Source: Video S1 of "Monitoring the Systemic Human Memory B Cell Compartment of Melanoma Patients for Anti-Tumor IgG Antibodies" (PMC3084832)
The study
The authors grow B cells from the blood of melanoma patients and healthy volunteers, screen the IgG antibodies they secrete for binding to melanoma cells, and test selected patient-derived monoclonal antibodies in culture with immune effector cells.

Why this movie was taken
It is one of two matching live-cell cytotoxicity assays, each with a different monoclonal antibody from the same patient; this one uses antibody 6_2G3. Targets are human A-375 metastatic melanoma cells, pre-labelled with the live-cell dye Calcein AM (green). Effectors are human U-937 monocytic cells, which carry Fc gamma receptors; they were incubated with the antibody for 30 min, stained with CellTracker Blue (blue) and added at 3 per tumour cell. Ethidium homodimer-1 in the medium (red) enters dead cells and labels their DNA. Single merged view, 20x objective; the methods give one image every 5 min for two hours. The file has 20 frames, with no printed clock or scale bar.

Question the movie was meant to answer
What happens over time to the tumour cells and the monocytic cells, in viability and movement, when this antibody is present?

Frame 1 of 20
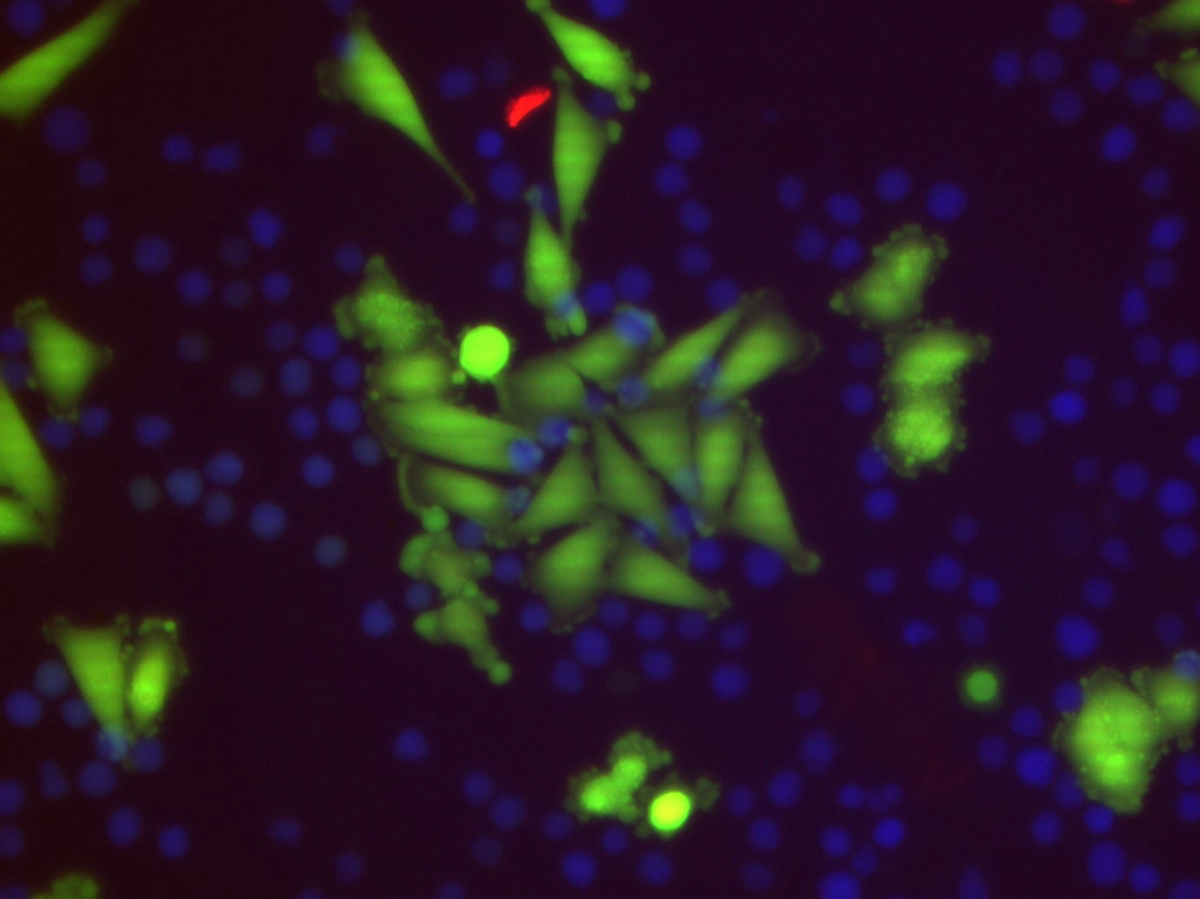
This co-culture tests whether patient antibody 6_2G3 can turn monocytic cells against melanoma. An IgG that binds a tumour-cell surface antigen with its Fab arms can engage Fc gamma receptors on U-937 cells with its Fc, and clustering those receptors can trigger adhesion, phagocytosis or killing. Live A-375 cells report their own integrity: their esterases convert calcein AM to fluorescent calcein, which an intact membrane retains. Once the membrane fails, calcein leaks out and ethidium homodimer reaches the DNA.

At the start, nearly all the melanoma cells are viable. They hold calcein and stay spread, as packed polygonal cells in the central colony and spindle-shaped cells around it. Many cells outside the colony's interior already carry small rounded protrusions along their edges, probably blebs, so some cortical stress may precede filming or have begun with effector addition. The very bright sphere beside the colony has rounded up, for mitosis or detachment. One compact cell in the lower cluster is so rich in calcein that its apparent ethidium signal may be spill-over, so its membrane may well be intact. One elongated ethidium-positive body without calcein is already dead. The U-937 cells are round and mostly scattered singly, with a few over or against tumour cells; one frame cannot separate binding from chance settling.

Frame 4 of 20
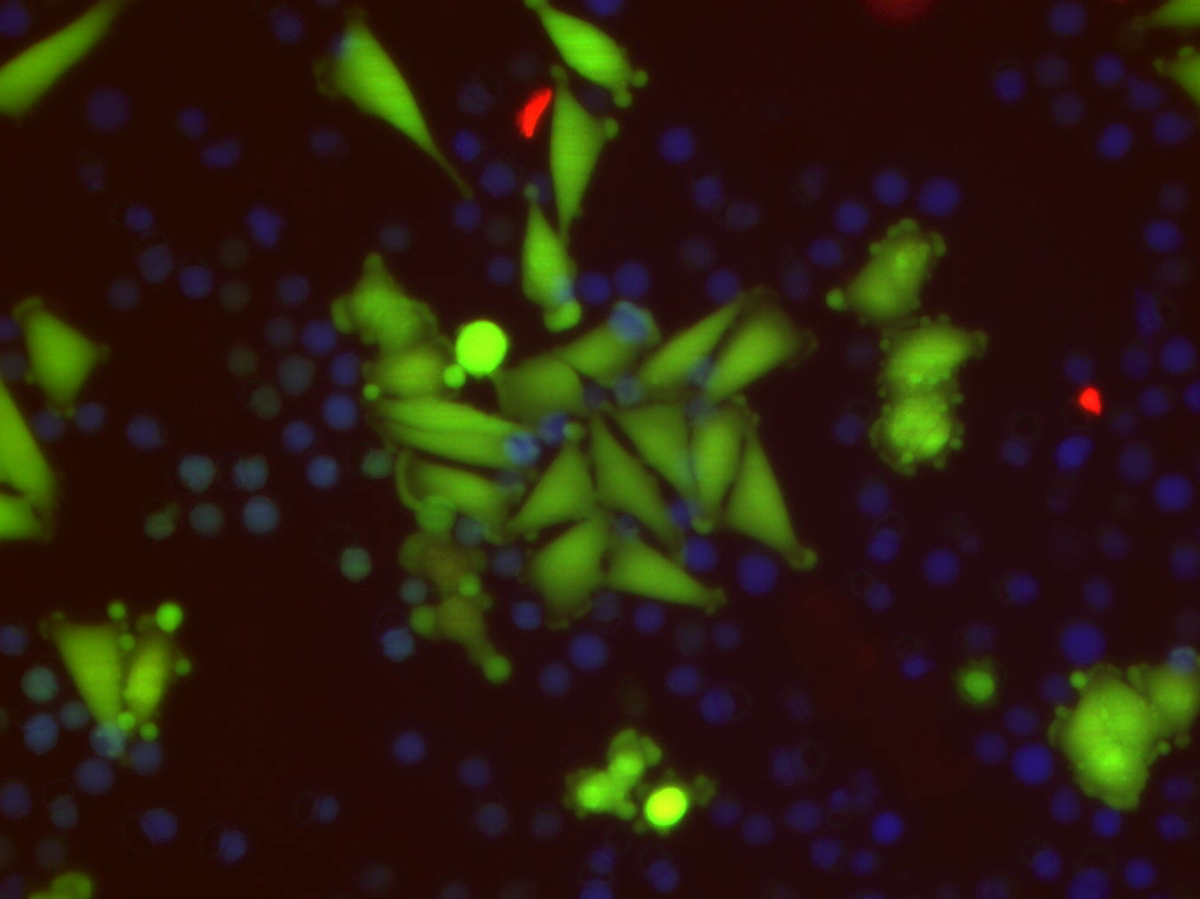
Cortical stress in the melanoma cells is progressing, and one cell's membrane appears to be giving way. Blebs on the lower-left pair, and fewer on other cells, have enlarged into smooth, calcein-filled spheres. This suggests cytosol is pushing out where membrane has come away from the actin cortex, faster than the cortex can rebuild and retract it. At the colony's lower-left edge, the lobed cells lose calcein and gain a faint ethidium tint, consistent with early permeabilisation. Most other tumour cells stay spread and keep calcein, including the compact cell in the lower cluster.

U-937 cells stay mostly round and shift only slightly, without visible gathering on tumour cells. Many gain a weak calcein signal, strongest left of the colony, probably by hydrolysing residual calcein AM; several of these lack tumour contact, so uptake of tumour fragments is less likely. CellTracker Blue is also starting to fade, unevenly from cell to cell. A small ethidium-positive body appears among the U-937 cells to the colony's right, either a newly dead cell or one that drifted in. None of this yet ties the damage to the antibody.

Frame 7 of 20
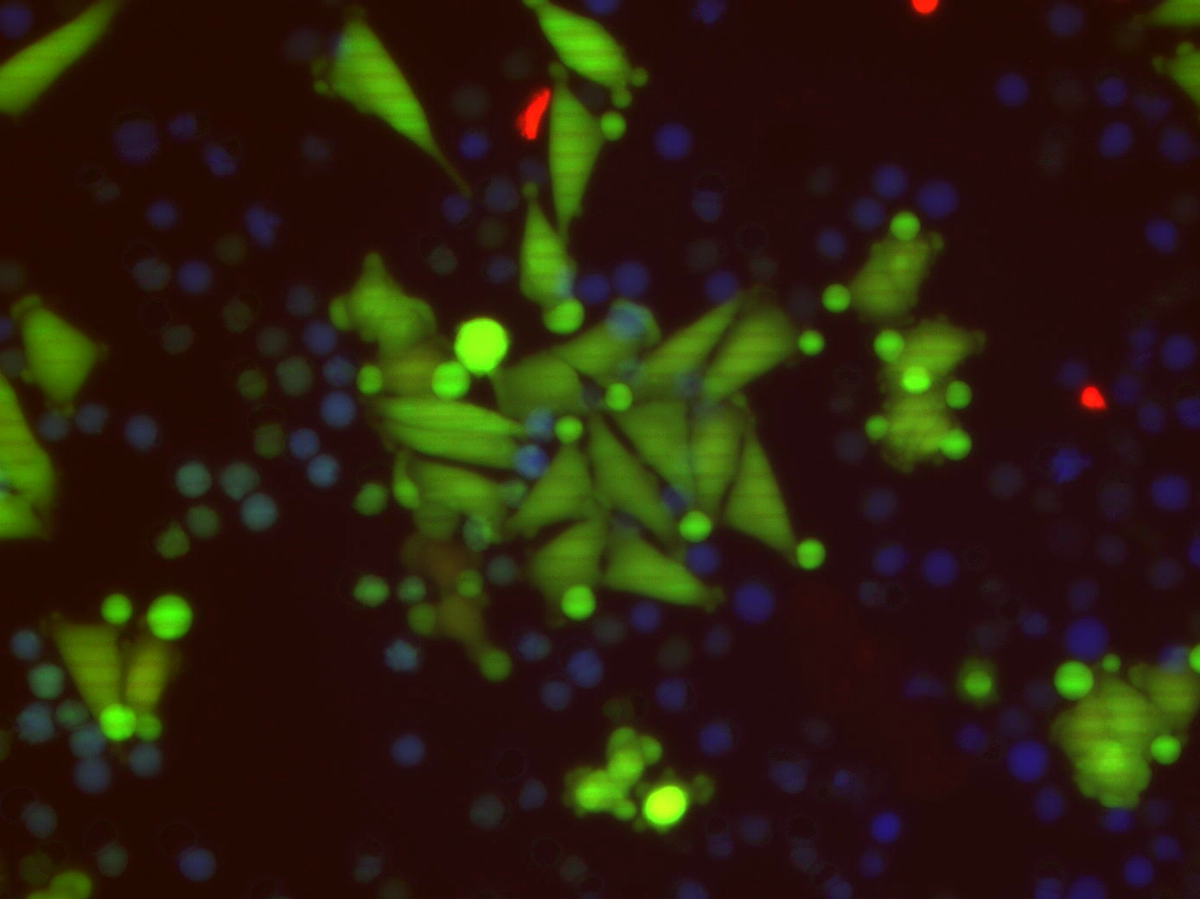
Cortical failure is spreading through the melanoma population: cells inside the colony that were smooth now push out blebs, usually one or two each, often at their tips. These spheres stay in place and enlarge from frame to frame, whereas ordinary blebs in other cells usually retract over 1–2 min as a new cortex contracts [PMC4632591]. On the cells right of the colony, a few blebs grow large while many small ones remain or fade, perhaps because cytosol flows into the least restrained sites. Impaired cortical repair, as in ATP loss or calcium overload, is a plausible cause. The spheres retain calcein, so their membranes are still sealed.

The lower-left pair's bodies dim and look faintly ethidium-tinted, and the lobed cells keep losing calcein, consistent with slow permeabilisation.

The U-937 cells are changing too. Some have lost most of their CellTracker Blue and keep only weak calcein, while neighbours stay bright. Such unevenness is hard to explain by bleaching alone; without ethidium staining it fits dye export or slow leak better than lysis. Most stay round and none visibly converge, and many blebs form without a U-937 neighbour. Contact killing therefore explains the blebbing poorly; soluble factors, direct antibody effects or phototoxicity remain possible. The dead body at the upper edge only settled into focus, so it is not a new death.

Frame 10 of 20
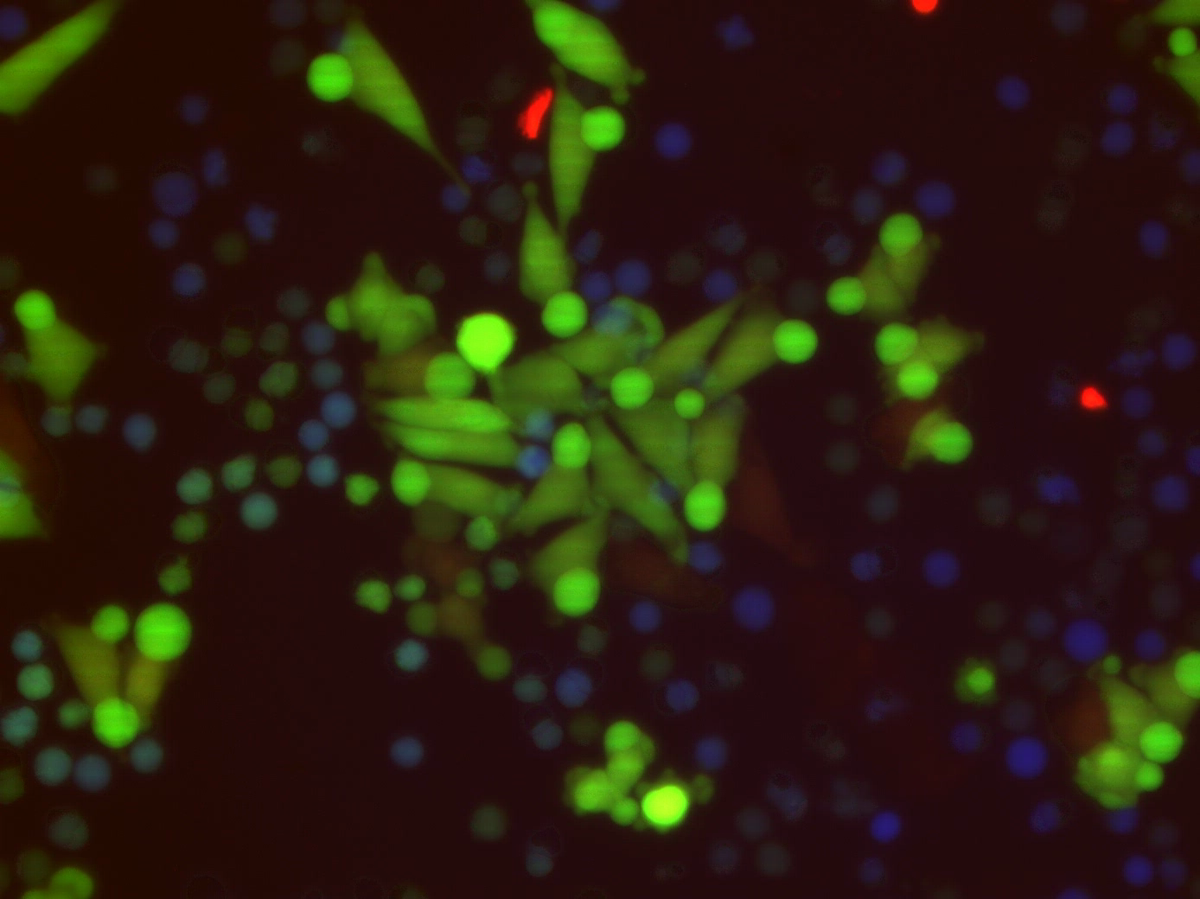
Melanoma cells are now lysing outright: bleb growth has passed into whole-membrane rupture. The cell at the colony's right edge held calcein in both body and bleb, then lost nearly all of it within one frame interval (about 5 min by the methods). A lower-edge cell, one of the cells at the left edge of the field and parts of the right-hand groups follow by the end. Each leaves a faint ethidium-stained ghost, and the edge cell's keeps its spread outline. Collapse without shrinkage or fragmentation fits lytic, oncotic-type death better than classical apoptosis. The ethidium is diffuse, so nuclear staining has probably only begun.

In surviving cells, blebs enlarge into one or two dominant spheres, probably fed by swelling and cytosol flow through a weakened cortex. The lower-left pair still has bright blebs on dimming, ethidium-tinted bodies, and a cell at the colony's left side dims the same way, so permeabilisation is gradual in some cells and abrupt in others; restricted exchange with the bleb could explain that contrast.

Most U-937 cells remain round while more lose CellTracker Blue. A few calcein-positive ones left of the colony turn irregular and begin to shift, but none gather on the cells that lyse. Contact killing still lacks visible support, and the antibody's role cannot be judged without a control.

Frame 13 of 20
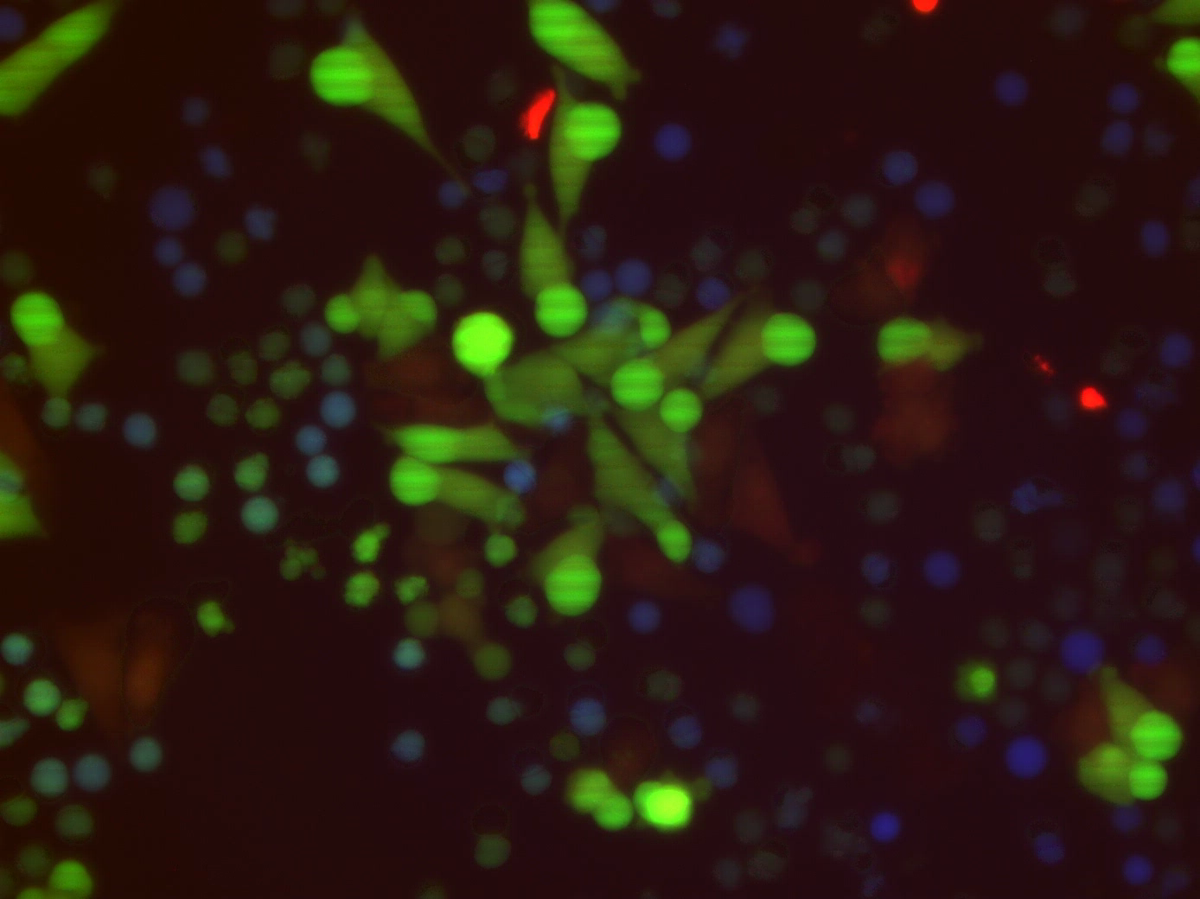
Membrane rupture is now spreading through the melanoma population. About eleven more cells empty over the interval, a few at a time: part of the right-hand group and a cell in the left-hand stack first, then the lower-left pair one after the other, then colony cells and one in the lower cluster. Bleb and body usually lose calcein within the same interval, so rupture opens the whole cell at once. One left-hand colony cell differs: its body fades first, and its bleb dims over several frames before both are empty, so slow permeabilisation with restricted exchange still fits that cell. The stack cell ruptures without a large bleb, so ballooning is common but not required. Ethidium is now concentrating in one right-hand ghost's nucleus, as expected when it reaches DNA. Survivors' spheres keep enlarging.

Several small, calcein-positive cells left of the colony, probably U-937, become more lobed and shift steadily from frame to frame, mostly past tumour cells. They may be crawling after activation, though blebbing and drift are possible. About half of the U-937 cells that began bright have now lost most of their CellTracker Blue, still largely without ethidium staining. U-937 cells lie beside one colony cell before it ruptures, but others rupture without obvious contact, so contact killing remains unproven.

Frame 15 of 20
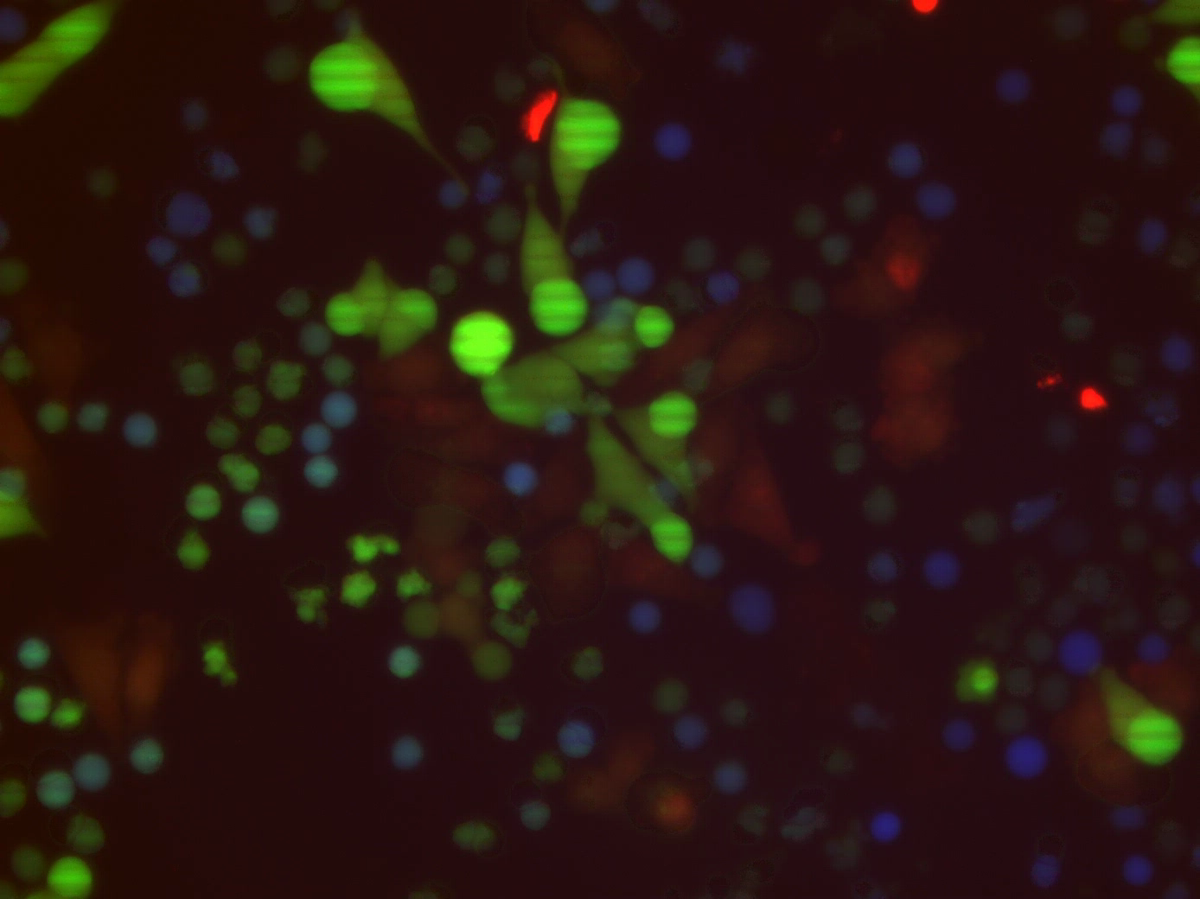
Rupture is accelerating: about eleven melanoma cells lose calcein over these two intervals, as many as in the previous three. The stack's two cells empty one after the other, as do two neighbours on the colony's right side. Isolated cells on opposite sides of the field also rupture, so many cells are probably reaching a common damage threshold, though neighbours could also harm each other. The upper spindle empties without a large bleb, again showing that ballooning is not required.

The compact cell in the lower cluster first swells and dims, then empties by the end of the interval, leaving a concentrated ethidium signal. Survivors' blebs keep swelling, most clearly on the upper cell beside the old dead body, while the rounded sphere stays intact.

More U-937 cells, or what are probably U-937 cells, become lobed left of and below the colony, suggesting activation, motility or their own blebbing. Some touch cells that rupture, but they do not converge on targets generally, so antibody-directed contact killing remains unproven.

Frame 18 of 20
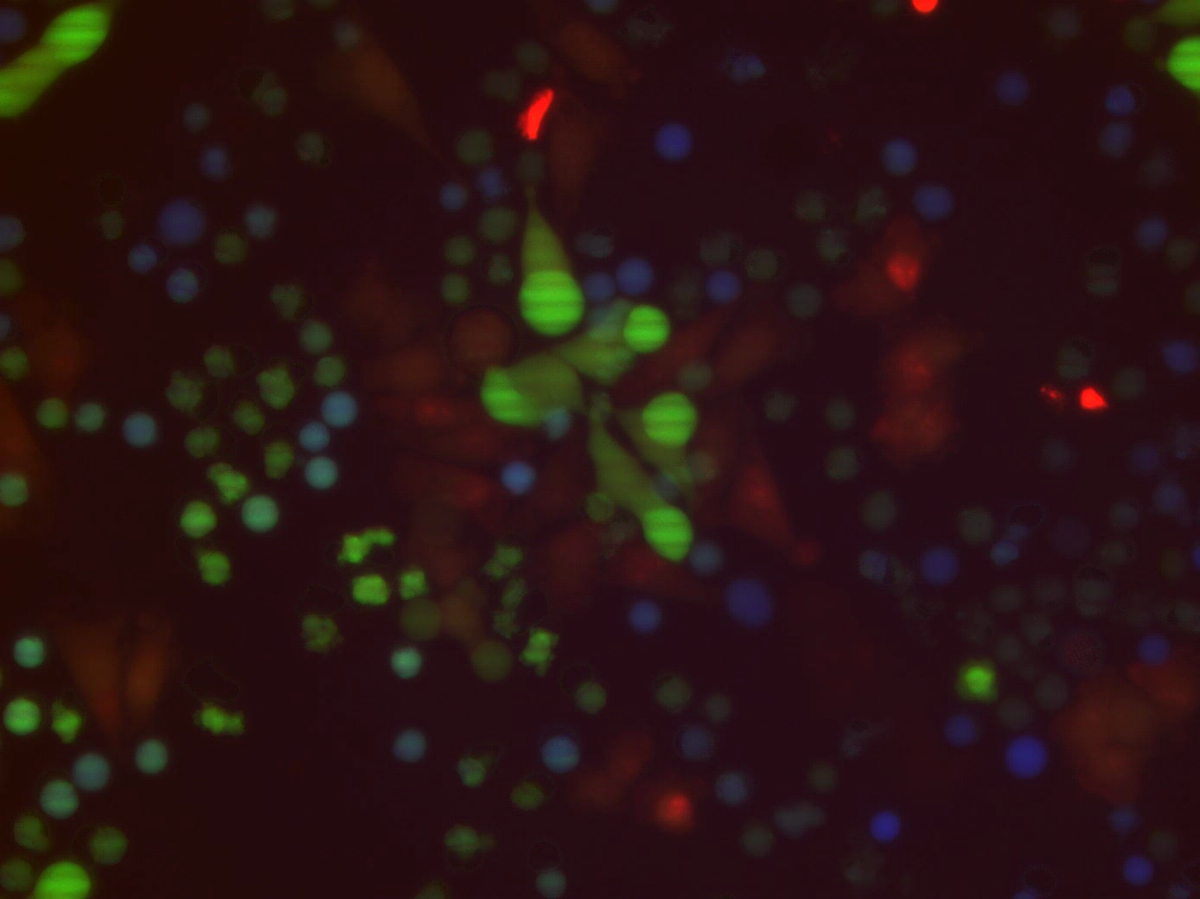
Rupture has reached most of the remaining melanoma cells: about seven more lose calcein over three intervals. That is slower than the previous two, probably because fewer intact cells remain. The cell beside the old dead body and one member of the left-hand pair empty first. The other pair member, the large-blebbed upper cell and the left-edge and lower-right cells follow, then the rounded sphere. The sphere's ghost stays round with diffuse ethidium, so rounding had not protected it, and spreading is not required for rupture. Ethidium also strengthens in the lower-cluster ghost. Survivors progress along the same path: a central colony cell and the upper-corner cell push out bulges.

Probable U-937 cells left of and below the colony become more lobed and keep shifting. Beside the lower-right ghost, one round U-937 cell that had stayed bright loses CellTracker Blue within one interval and turns faintly ethidium-tinted, suggesting an effector is lysing too. This differs from the gradual dye loss in its neighbours, which mostly show no ethidium. One such cell is thin evidence for a non-selective stress such as phototoxicity, and antibody effects remain possible.

